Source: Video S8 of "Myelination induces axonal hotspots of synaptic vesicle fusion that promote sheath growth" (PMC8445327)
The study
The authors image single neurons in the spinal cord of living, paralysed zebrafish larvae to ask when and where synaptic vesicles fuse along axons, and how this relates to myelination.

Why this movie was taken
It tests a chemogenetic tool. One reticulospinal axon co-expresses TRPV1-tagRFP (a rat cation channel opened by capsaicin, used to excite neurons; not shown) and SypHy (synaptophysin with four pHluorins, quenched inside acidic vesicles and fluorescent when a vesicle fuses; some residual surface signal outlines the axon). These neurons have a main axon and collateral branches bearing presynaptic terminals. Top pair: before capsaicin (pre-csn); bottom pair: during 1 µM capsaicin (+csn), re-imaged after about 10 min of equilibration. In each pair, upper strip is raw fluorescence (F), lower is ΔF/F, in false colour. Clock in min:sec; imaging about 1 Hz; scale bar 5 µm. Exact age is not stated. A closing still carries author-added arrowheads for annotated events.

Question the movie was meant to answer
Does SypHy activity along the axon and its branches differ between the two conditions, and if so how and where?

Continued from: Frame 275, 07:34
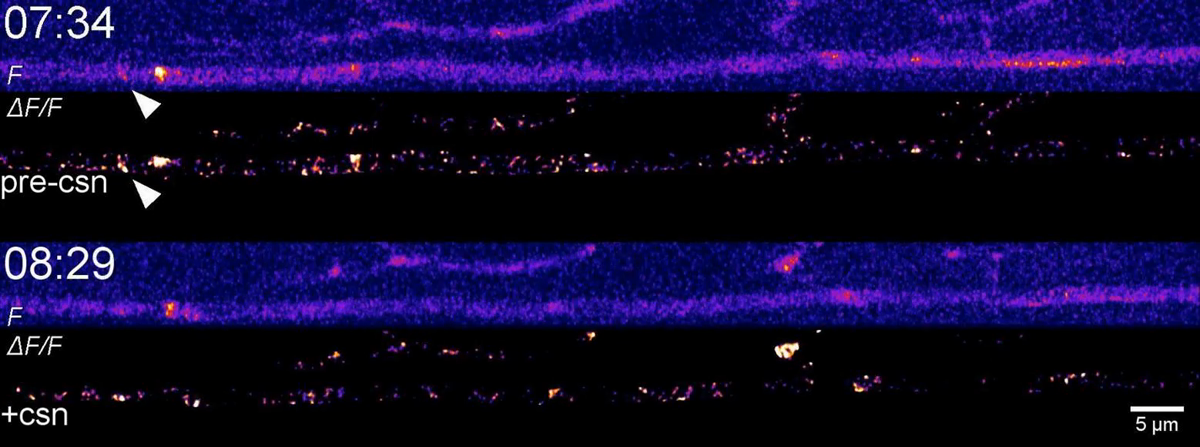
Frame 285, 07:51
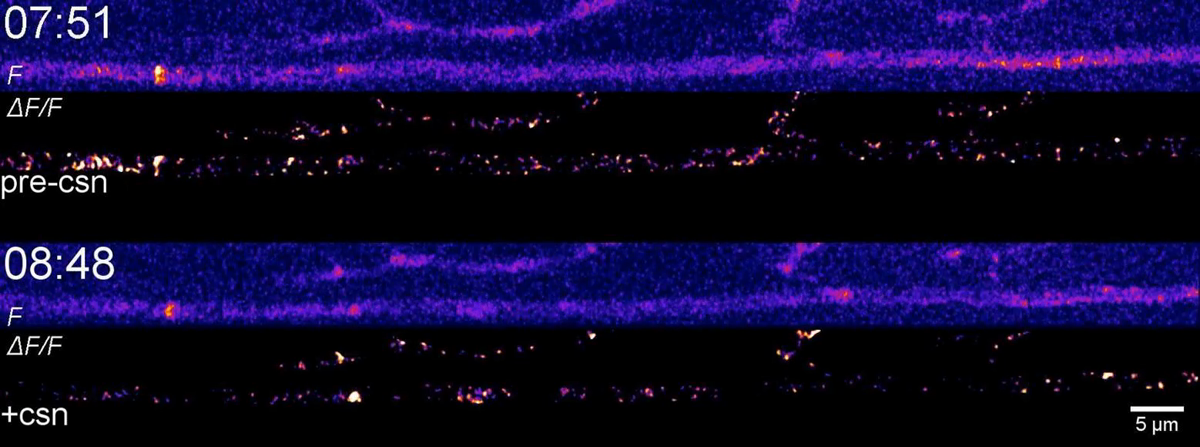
In capsaicin, the main axon now most clearly shows transport rather than fusion. A SypHy-bright focus leaves the side of the large pool at 08:29 and is seen at successive positions at 08:33, 08:34, 08:38 and 08:42. By 08:44 it has covered about 16 µm and halted about 18 µm from the pool, still compact at 08:48. One-way travel near 1 µm/s fits motor-driven movement of a poorly acidified organelle, so other shifting foci near the pool may also have been transported. A new patch, about 11 µm farther along the shaft by 08:48, could be fusion.

The collateral burst shrinks in ΔF/F from 08:33 and is mostly gone by 08:48, as retrieval, re-acidification or membrane spread would produce. Signal higher on that branch at 08:48 may be new fusion.

Before the drug, the first marked spot stays bright in F and ΔF/F. The newest marked focus leaves its place after 07:41, when its mark ends, and breaks into foci shifted 1–2 µm away from the first spot. Coherent ΔF/F extends several micrometres along this near-end shaft by 07:46–07:51. Moving organelles, membrane spread or several small fusions all fit, and a slight focus shift may add to it.

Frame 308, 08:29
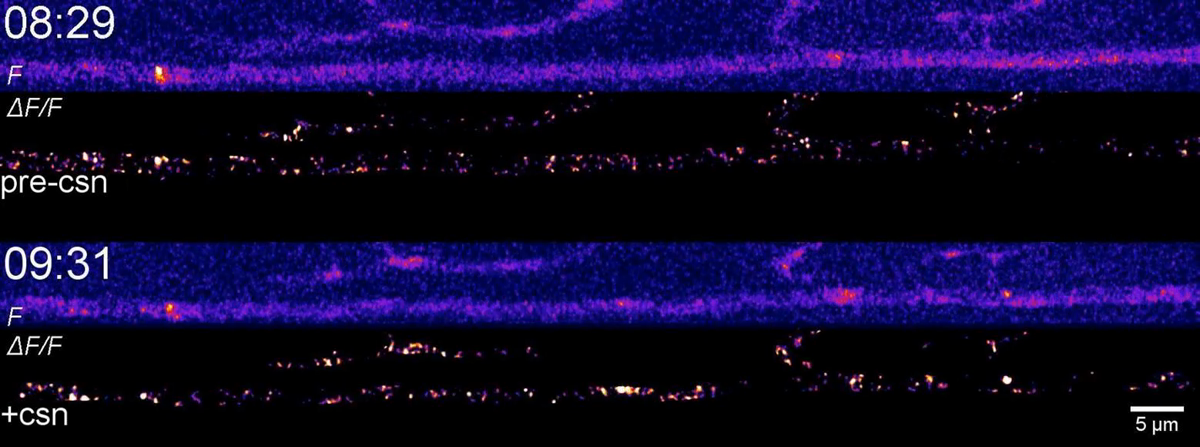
In capsaicin, the main axon probably moves another SypHy-bright body through the mid-shaft, between the collaterals. A focus that is compact by 08:53 shifts about 4–5 µm toward the distant collaterals by about 09:10, briefly appearing as two foci, then stays within about 1 µm and broadens to 09:31. A poorly acidified organelle that arrived and halted fits the one-way shift; repeated fusion with membrane spread could explain the later persistence and broadening.

The transported body that halted at 08:44 is gone from that spot by 08:55. It may have re-acidified or moved on, since a compact focus now lies about 9 µm ahead. In the distant shaft, a focus lies about 3 µm nearer the collaterals at 09:30 than at 09:19 and is sharp in F and ΔF/F at 09:31, which also suggests transport. One collateral holds clustered ΔF/F from 09:10 to 09:31, suggesting sustained or repeated release.

Before the drug, the near-end ΔF/F subsides by about 08:24 while the first marked spot stays bright with its own ΔF/F, as expected when short-lived foci clear around a standing pool that still holds added reporter.

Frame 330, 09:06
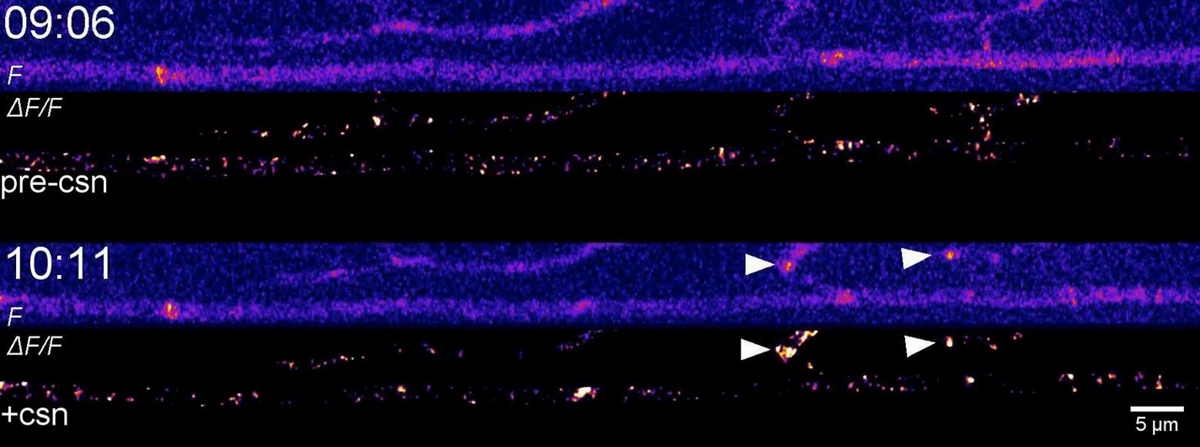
In capsaicin, two collaterals now probably fuse vesicles at sites that the authors mark. The branch that carried the earlier burst holds changing ΔF/F clusters from 09:38 to 09:51, weakens by 09:58, then forms a strong focus in F and ΔF/F at 10:11. On a neighbouring collateral, a faint standing spot brightens sharply at 10:04 and stays compact at 10:11. Rises at spots already holding reporter fit repeated fusion at presynaptic terminals, though terminals are not labelled separately.

The main axon gains a marked focus about 6 µm from the large pool at 09:38. It has shifted about 1 µm since its first appearance at 09:34, stays nearly in place to 09:47 and is gone by about 09:58, so fusion followed by spread or a passing organelle fits. The distant focus seen at 09:31 vanishes within 7 s, suggesting fast clearance or onward transport.

Before the drug, the first marked spot persists but has lost about half of its added F and ΔF/F since 08:37, as retrieval or spread outpacing new fusion would produce. One collateral gains weak clustered signal by 09:06.

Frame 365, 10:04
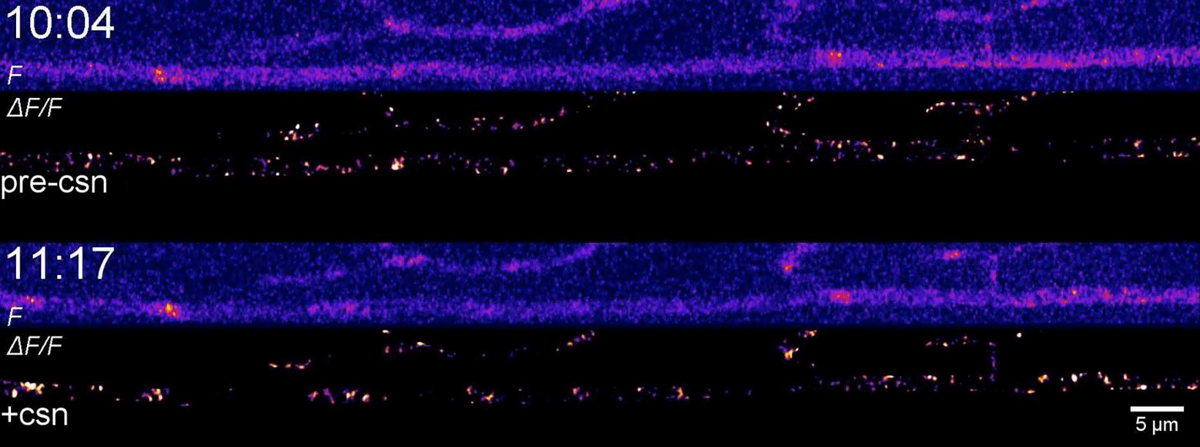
In capsaicin, one collateral probably sustains release for over a minute. The collateral site marked at 10:11 stays in the same place; its F peaks near 10:28 and falls by more than half by 11:00, while its ΔF/F spreads up the branch, shrinks and spreads again before weakening toward 11:17. These surges without net movement favour repeated fusion at a terminal, at first outpacing retrieval, over a passing organelle. At the neighbouring marked site, ΔF/F lasts to 10:34 and is nearly gone by 10:50, then F partly rises again at 11:05–11:11, fitting a shorter bout onto standing reporter with some renewed release.

The main axon also remains active. A shaft site about 17 µm from the large pool brightens in F and ΔF/F at 10:26–10:41 and again at 10:52–11:18, within about 1 µm of where the transported focus halted at 08:44. Organelles may tend to stop where release machinery sits, or the site may simply collect passing bodies. The mid-shaft site bright at 10:11 regains ΔF/F from 10:43 to 11:05, so local hotspots remain likely, though transport could contribute.

Before the drug, the same collateral gains clustered ΔF/F at 09:34 but only weak F. It may already release at baseline, with fusion stronger or longer-lasting in capsaicin. The first marked shaft spot dims to its starting level by 09:44.

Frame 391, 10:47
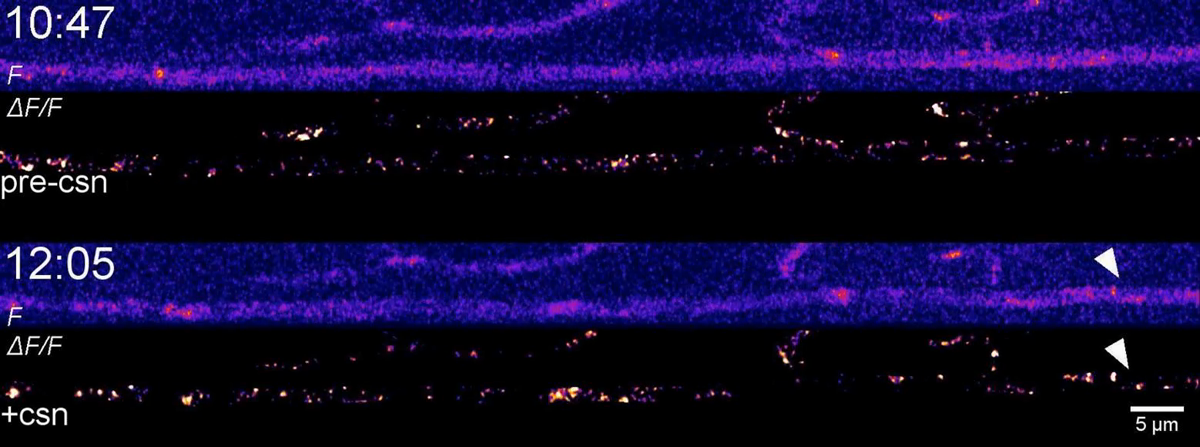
In capsaicin, the main axon stays active over a long stretch beyond the collaterals. Its SypHy foci rearrange from one time to the next, and by 12:05 a compact spot in F and ΔF/F is marked there. This could be new fusion or an arriving organelle. Elsewhere, mid-shaft foci appear at 11:57 and by 12:05 form a patch about 3 µm across, bright in F and ΔF/F, fitting clustered fusion with membrane spread or several bodies meeting. A thin collateral reaching the distant shaft gains ΔF/F by 11:41 and keeps changing foci to 12:05. The large pool dims below its starting level from about 11:35 and looks elongated by 12:05, so reporter is probably leaving this slowly turning-over store through retrieval or lateral spread.

Before the drug, a collateral site flickers in ΔF/F from 10:25 and brightens abruptly in F and ΔF/F at 10:47. Once the two recordings are aligned, it lies at the same place as the outer collateral site the authors mark in capsaicin, so this terminal probably already releases at baseline. The first marked shaft spot flickers around its starting brightness.

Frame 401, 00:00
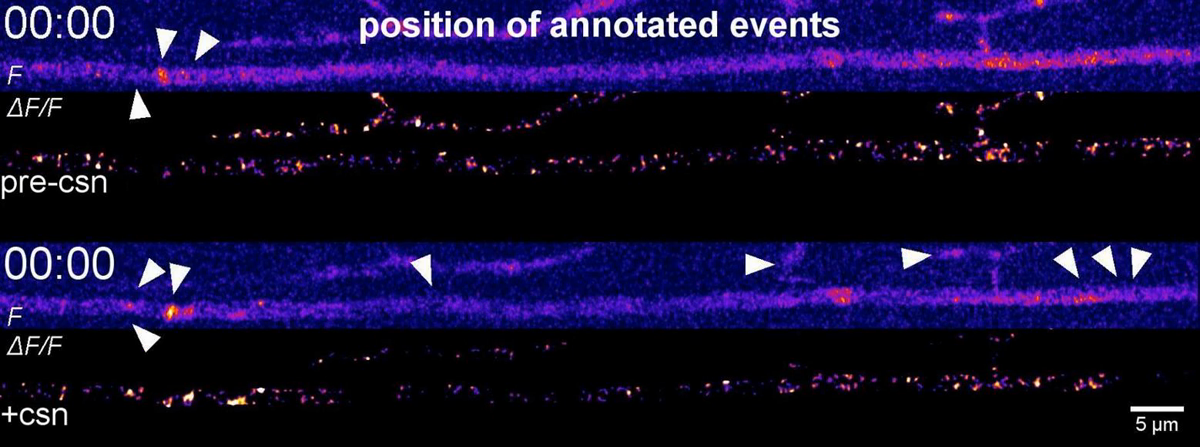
In capsaicin, the main axon probably moves a SypHy-bright organelle through the distant shaft. The marked focus is very bright and compact by 12:09 and glides steadily toward the collaterals, covering about 2.5 µm between 12:06 and 12:20, with strong ΔF/F. Membrane spread would have dimmed and widened it, and release at neighbouring sites in turn should move it in jumps, so fusion may have come first, then slow movement. The large pool regains its starting brightness by 12:14–12:20 with ΔF/F at its flank, so it has not run down and still receives reporter.

Before the drug, the collateral focus stays strong to about 10:56 and weakens by 11:00, consistent with clearance after a short bout, while the first marked shaft spot is near its starting level.

The closing still reuses the first frames to map marked positions: three within one shaft hotspot about 6 µm long before capsaicin, against nine afterward, seven spread along the shaft and two on collaterals. TRPV1 activation thus appears to increase and spread the events the authors accept. Baseline activity also includes unmarked branch signals and many mobile foci, however, some marked foci themselves move in both conditions, and this is one axon without a vehicle control.

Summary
Vesicle fusion exposes SypHy to neutral pH, so this reticulospinal axon brightens where vesicles fuse and dims as reporter is retrieved, re-acidified or spreads. Capsaicin should open TRPV1, depolarising the axon and admitting calcium; neither was measured here, but a companion recording of a TRPV1-expressing axon shows repeated axonal calcium surges in capsaicin and a flat signal before it. Before the drug, one collateral was active from about 00:54, and one shaft hotspot gained reporter in a jump at 04:40, then took in or met several mobile foci (05:23–06:48). In capsaicin, stationary sites switched on and off out of step: at the first marked shaft site (00:44–01:47), a collateral (00:42–02:00) and a mid-shaft site (04:10–05:23). The large standing pool gained reporter from 01:14 and returned to its starting level by 06:54. Other bodies moved: one ran about 6 µm and halted (05:42–05:56), then faded in place by 08:10; another covered about 16 µm in 15 s (08:29–08:44). Collaterals joined with a burst from 08:21 and bouts from 10:04 to about 11:15. A focus was still gliding through the distant shaft at 12:20.

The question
Partly. By the authors' marks, SypHy activity differs: three pre-drug events, all in one shaft hotspot, against nine in capsaicin, seven spread along the shaft and two on collaterals. The recordings run to about 11:00 and 12:20, so duration alone does not explain this. Counting every transient bright focus along the shaft, unmarked and moving ones included, gives much closer rates, about seven per minute before and eight during capsaicin. That count mixes fusion, transport and noise and does not recover every marked event, so the difference lies in which events the authors accept and where, not in a general silence beforehand. Branches were active in both conditions, and a pre-drug collateral brightening at 10:47 falls on a site later marked in capsaicin, so their increase is less certain. One axon, always imaged with drug second and without vehicle or TRPV1-negative controls, cannot establish cause.

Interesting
First, the large capsaicin pool lies exactly at the pre-drug hotspot, and the same collateral site is active in both recordings. The axon may have preset release sites that excitation recruits more often. Confidence is moderate; mapping active-zone proteins and myelin sheaths on the same axon would test whether hotspots hold release machinery and relate to myelination.

Second, SypHy-bright bodies move in both conditions, at up to about 1 µm/s, and some merge with a hotspot or halt for two minutes. Another movie of the study labels static and dynamic SypHy events separately, so the authors recognise the difference. Motors probably carry membrane retrieved before it re-acidified. Confidence is high for movement, low for origin; microtubule disruption, faster imaging and a pH-insensitive tag would help.

Third, sites brightened asynchronously and some bouts lasted about a minute, longer than the roughly 15 s retrieval and re-acidification seen at zebrafish ribbon terminals (PMC6598641). Release may be probabilistic at each site, or calcium entering through TRPV1 may act locally. In zebrafish Purkinje cells expressing the same channel, 1 µM capsaicin also activates random subsets of cells at any moment (PMC12021414). Slow retrieval could also prolong signals. Confidence is low at one image every 1.7–1.9 s; simultaneous calcium or voltage imaging, sodium-channel block and vesicle-fusion block with tetanus toxin would separate these.

